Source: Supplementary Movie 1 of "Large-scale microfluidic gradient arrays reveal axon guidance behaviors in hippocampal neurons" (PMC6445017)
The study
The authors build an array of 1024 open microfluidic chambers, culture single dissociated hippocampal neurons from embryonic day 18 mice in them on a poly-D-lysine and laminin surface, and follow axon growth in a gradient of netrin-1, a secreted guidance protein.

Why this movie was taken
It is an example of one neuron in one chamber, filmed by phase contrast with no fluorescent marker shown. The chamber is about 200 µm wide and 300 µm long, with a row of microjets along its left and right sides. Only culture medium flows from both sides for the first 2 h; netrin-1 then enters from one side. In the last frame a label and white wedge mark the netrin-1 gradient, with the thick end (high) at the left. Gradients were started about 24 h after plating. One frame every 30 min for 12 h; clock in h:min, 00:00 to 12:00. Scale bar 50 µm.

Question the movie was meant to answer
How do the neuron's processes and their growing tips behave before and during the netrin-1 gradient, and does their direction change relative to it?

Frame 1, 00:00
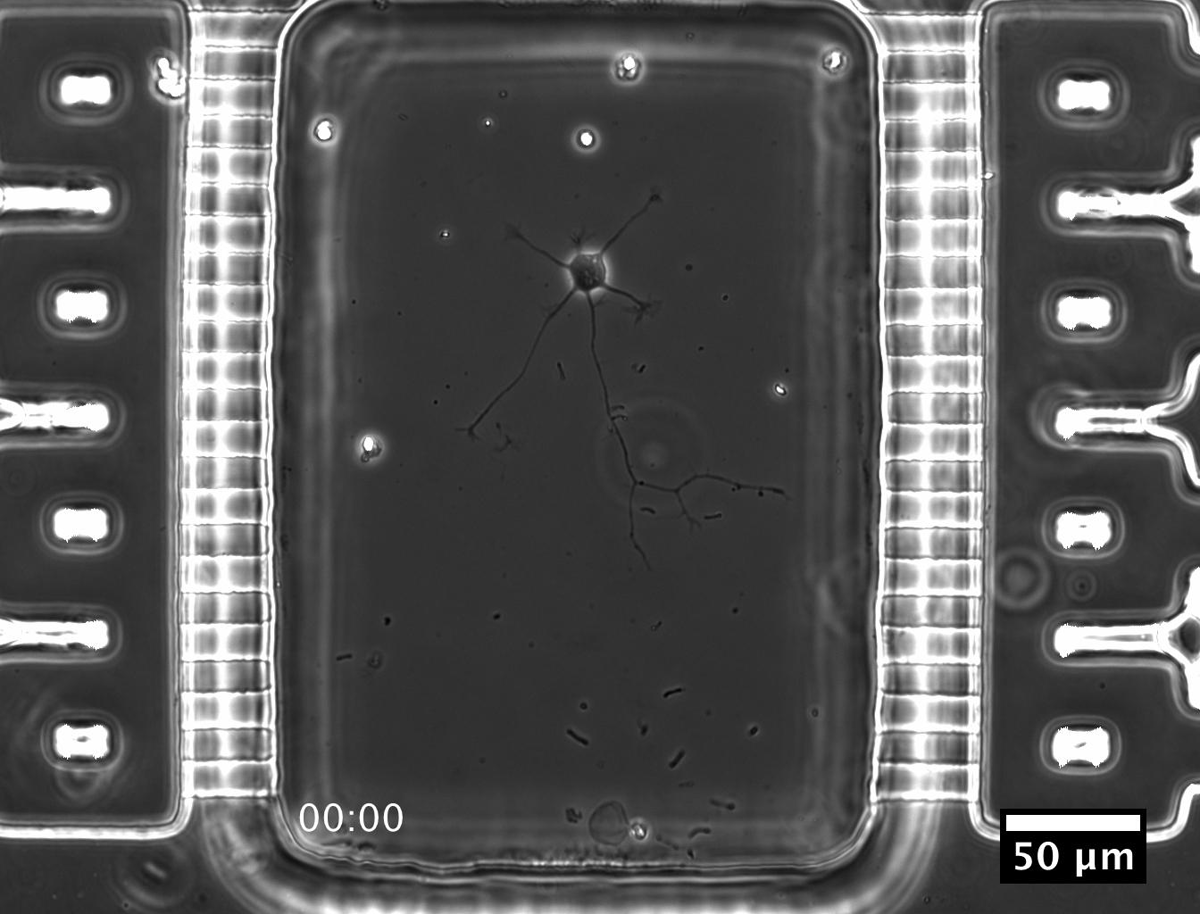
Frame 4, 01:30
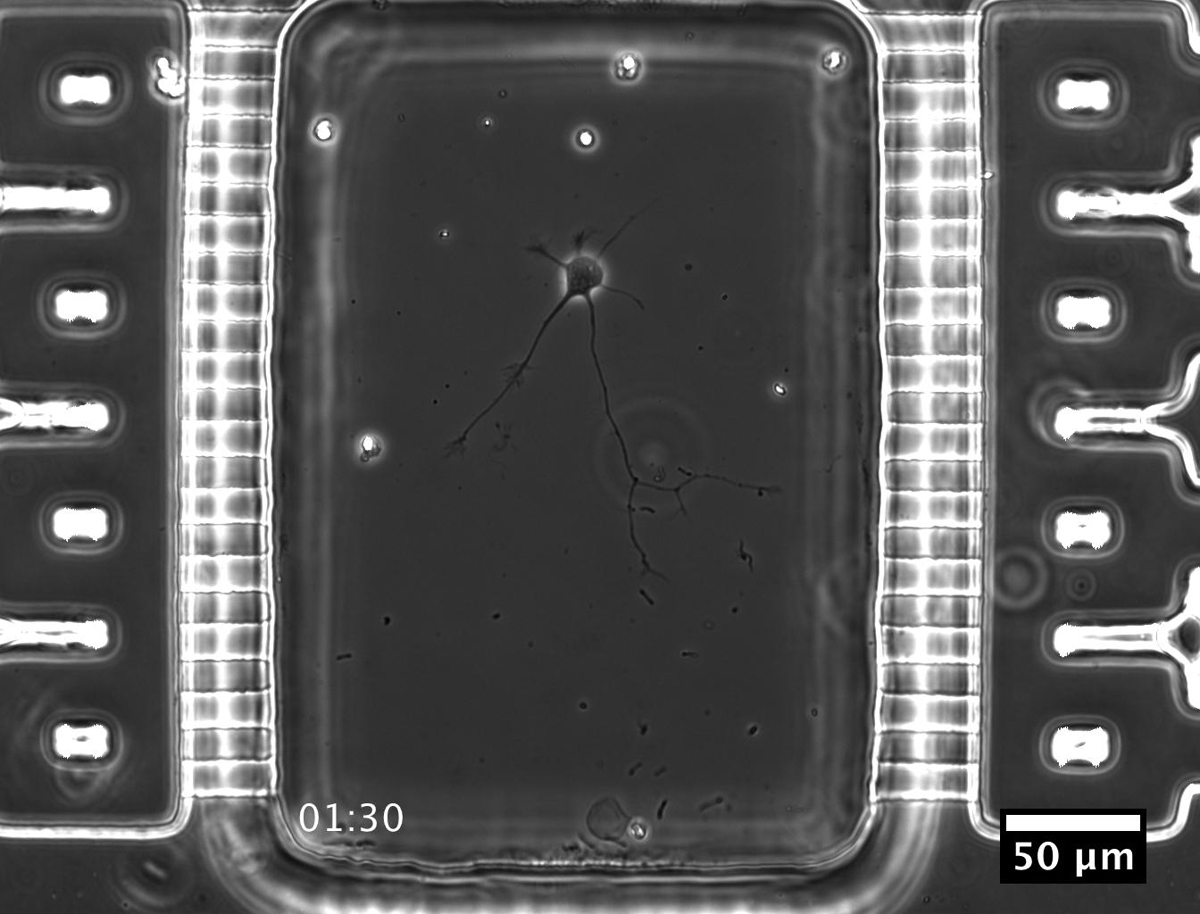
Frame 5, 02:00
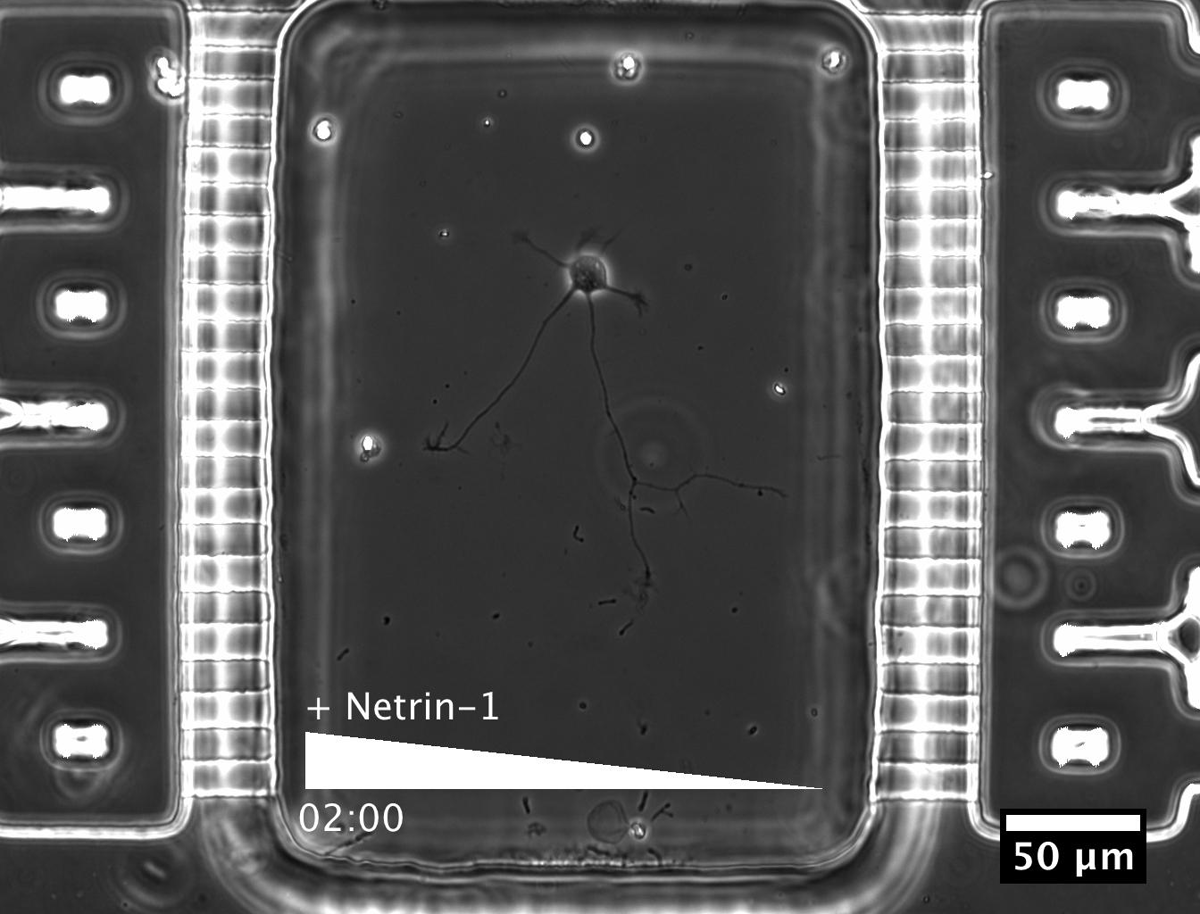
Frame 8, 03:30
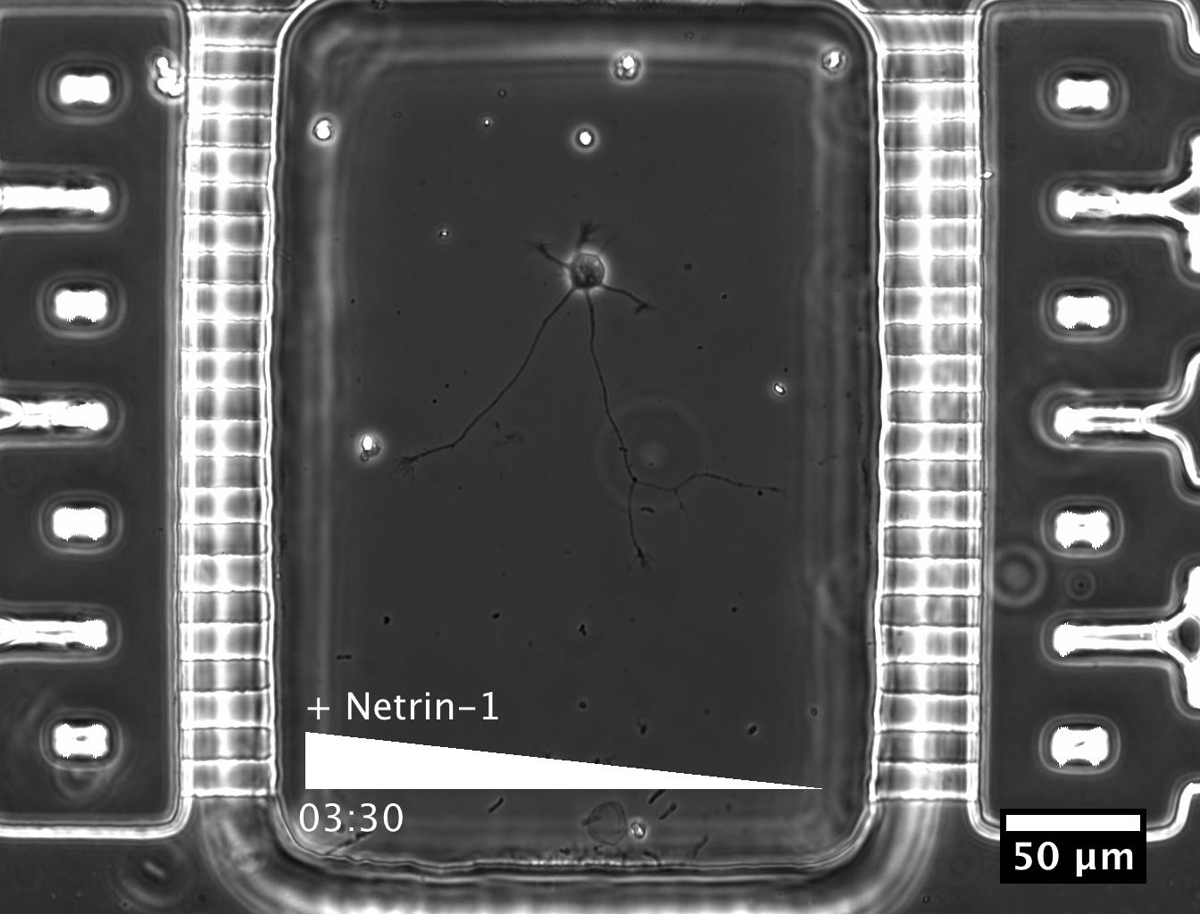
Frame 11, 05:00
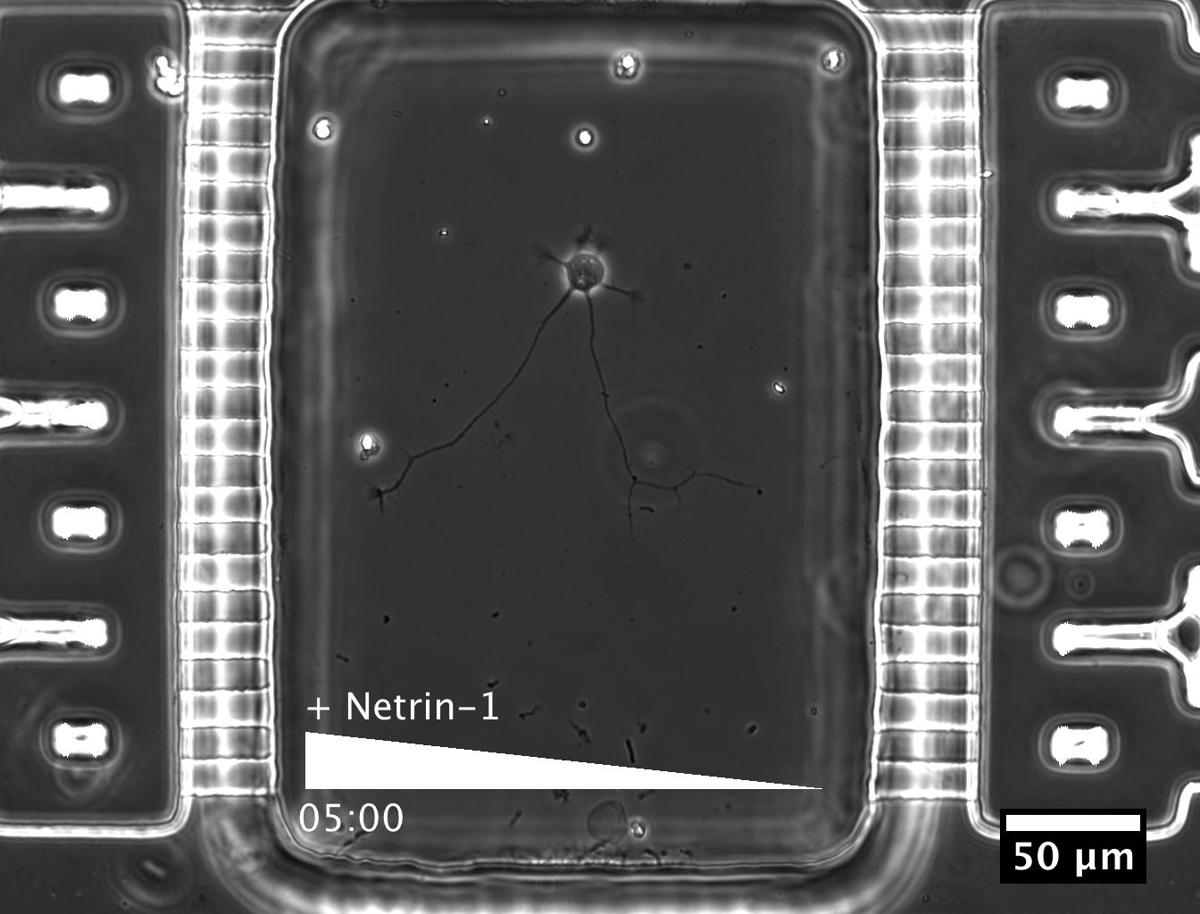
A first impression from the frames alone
The branch retracts to its secondary fork, pauses there, then regrows two arms with almost the original geometry. Seen: at 00:00 the rightward branch has a secondary fork with one arm rising to the right and a short spur pointing down. By 05:30-06:30 the outer stretch is gone and the stump ends at about the old fork position. At 07:00-08:00 two arms regrow from about the same place with similar directions. The notes call this new forking, but it looks like restoration of an old branch point. The downward branch also regrows along its 05:30-07:00 line after the 07:30 retraction, when a faint strand remained; however, its 05:30 surge followed a somewhat different line from its early course. Inference: a branch node may act as a stop for retraction and a memory for regrowth, through stable microtubule ends, persistent adhesion or membrane left on laminin.

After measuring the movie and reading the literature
Axon branch thinned and re-thickened, never fully withdrew
A side branch of a growing nerve cell seemed to shrink to its fork and regrow in the same shape, but a faint inner part of both arms stayed in view and a travelling bulge appears to have filled it again, much as is already described for these cells.

Three things come first. No actin, membrane or microtubule marker exists and frames are 30 min apart, so the cause is untested. The spur, the fainter arm, passes a background test on depth in 25 of 25 frames but on z in only 14 of 25. And one stretch without a detectable strand still came back on its old line.

The first reader saw a side branch shrink to its fork and rebuild two arms with the old geometry, and proposed a fork memory. The geometry is right: the fork stays within 1 px and arm angles within about 2 degrees. The full retraction is not confirmed. Between 05:00 and 05:30 the outer stretch disappears (43e-3 to 3e-3), but material remains 7-14 µm beyond the fork. The rising arm passes the depth test in 25 of 25 frames and z in 23 of 25. This largely meets the reader's own refutation criterion.

What returned near the fork was thickness. A filopodia-bearing swelling is at the node at 06:30, past it at 07:00, on both arms at 07:30, on the spur at 08:00 and gone by 08:30; the stem darkens about sixfold from 06:00 to 08:00. It resembles the growth-cone-like actin waves of hippocampal neurites, but new growth cones forming locally are not excluded.

Movie 3 has one comparable fork; movie 2 has none in the frames viewed. Over both movies 4 of 4 arms of 2 forks thinned and re-thickened on the same line. In movie 3 the right arm later shrank to its fork and did not return, so a fork does not ensure regrowth. Both arms thickened together at only 1 of 2 forks.

Whether a lost path is retraced is undecided. The down branch surged 5-7 µm off its old distal line at 05:30, yet the rising arm's next piece, undetectable in frames 12-15, returned within 1 px at frame 17. An unseen remnant or a track on laminin could explain the latter. Alternation between sister branches was not significant.

The source paper reports bursts and retractions of axon tips, not this branch. Regrowth along remnants, or in a new direction, is already stated in print (PMC3705140). A node memory is not needed for the fork; what is left is one example of two arms re-filled together.

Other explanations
(1) Node as stop and memory, arms regrown after loss. Against: arms remain; at 05:30-06:00 material ends beyond the fork. For: movie 3 right arm shrinks to the fork (but does not regrow); the rising arm's outer piece returned on its old line after no detectable strand, which fits path memory, though not specifically at a node. 0.07.
(2) Residual membrane or adhesion track on laminin guides the return. For: that same outer piece, and the borderline down tip in frames 16-17. Against: the 05:30 surge left its old distal line. It cannot be separated from a strand below phase-contrast detection. As a contributor 0.3; as sole cause at the fork 0.05.
(3) Local re-formation of growth cones at each arm instead of one travelling wave: not excluded at 30 min sampling. 0.2.
(4) Fixed debris or groove: against, the displaced down path. 0.03.
(5) Drift, splice or focus artefact: shifts below 2 px, neighbours sharp. 0.01.
(6) Competition between sister branches: frames 12-13 and 16-17 look reciprocal, but Spearman is -0.27, p 0.19 over all frames and -0.37, p 0.15 from frame 9; not supported. It could coexist with the main reading.
(7) Netrin-1 repulsion removing the low-side branch: outer loss 3 h after onset, later re-thickening; no netrin-free movie exists here, so untestable.

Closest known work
Nearest, opened: PMC3705140 (Rauch 2013). It states that after retraction a neurite may re-grow along neurite remnants (retraction fibres), take a new direction, or keep the former neurite as a branch, following a passage on Halloran and Kalil 1994. Same outcomes as here; its own data are NG108-15 growth cones, not hippocampal forks.
PMC4805541 (Winans 2016, opened): growth-cone-like actin waves in hippocampal neurites at 1 DIV widen the shaft transiently and are followed by extension, later retraction; same cell type and age, with actin marker; passage into both arms of an old fork is not in the passages read.
PMC5372798 (opened): such waves by phase contrast. PMC5741660 (opened): waves resemble growth cones, no net growth. PMC8714070 (opened): mouse hippocampal branch lifetimes, including wave-derived branches and netrin-1. PMC3911915 (opened): one branch grows while neighbours retract.
Not available: PMC2845293 (Flynn 2009, growth cone-like waves and branching) and PMC6733548 (MAP7), known by title only.
Left as new: only the example of a thin, persistent fork whose two arms are re-filled together, n = 1 fork.

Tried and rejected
The earlier contrast 'line kept where a strand remains, changed where it is lost' was withdrawn: 1 event for (down branch), 1 against (rising arm outer piece). The earlier statement that the spur was weakest in frames 13-14 was wrong: frames 20-21 are as weak or weaker. First null was not matched to segment length; replaced in a check. A three-ray node fit jumped between solutions and was replaced by line intersection, which fails in frame 15 and is off in frame 4. Threshold tip lists broke on gaps. The first spur measure missed the line by 2.5 px. Outer segment C was contaminated by a debris dot. Sister-branch anticorrelation was not significant. Passing rods disturb frames 2-4.

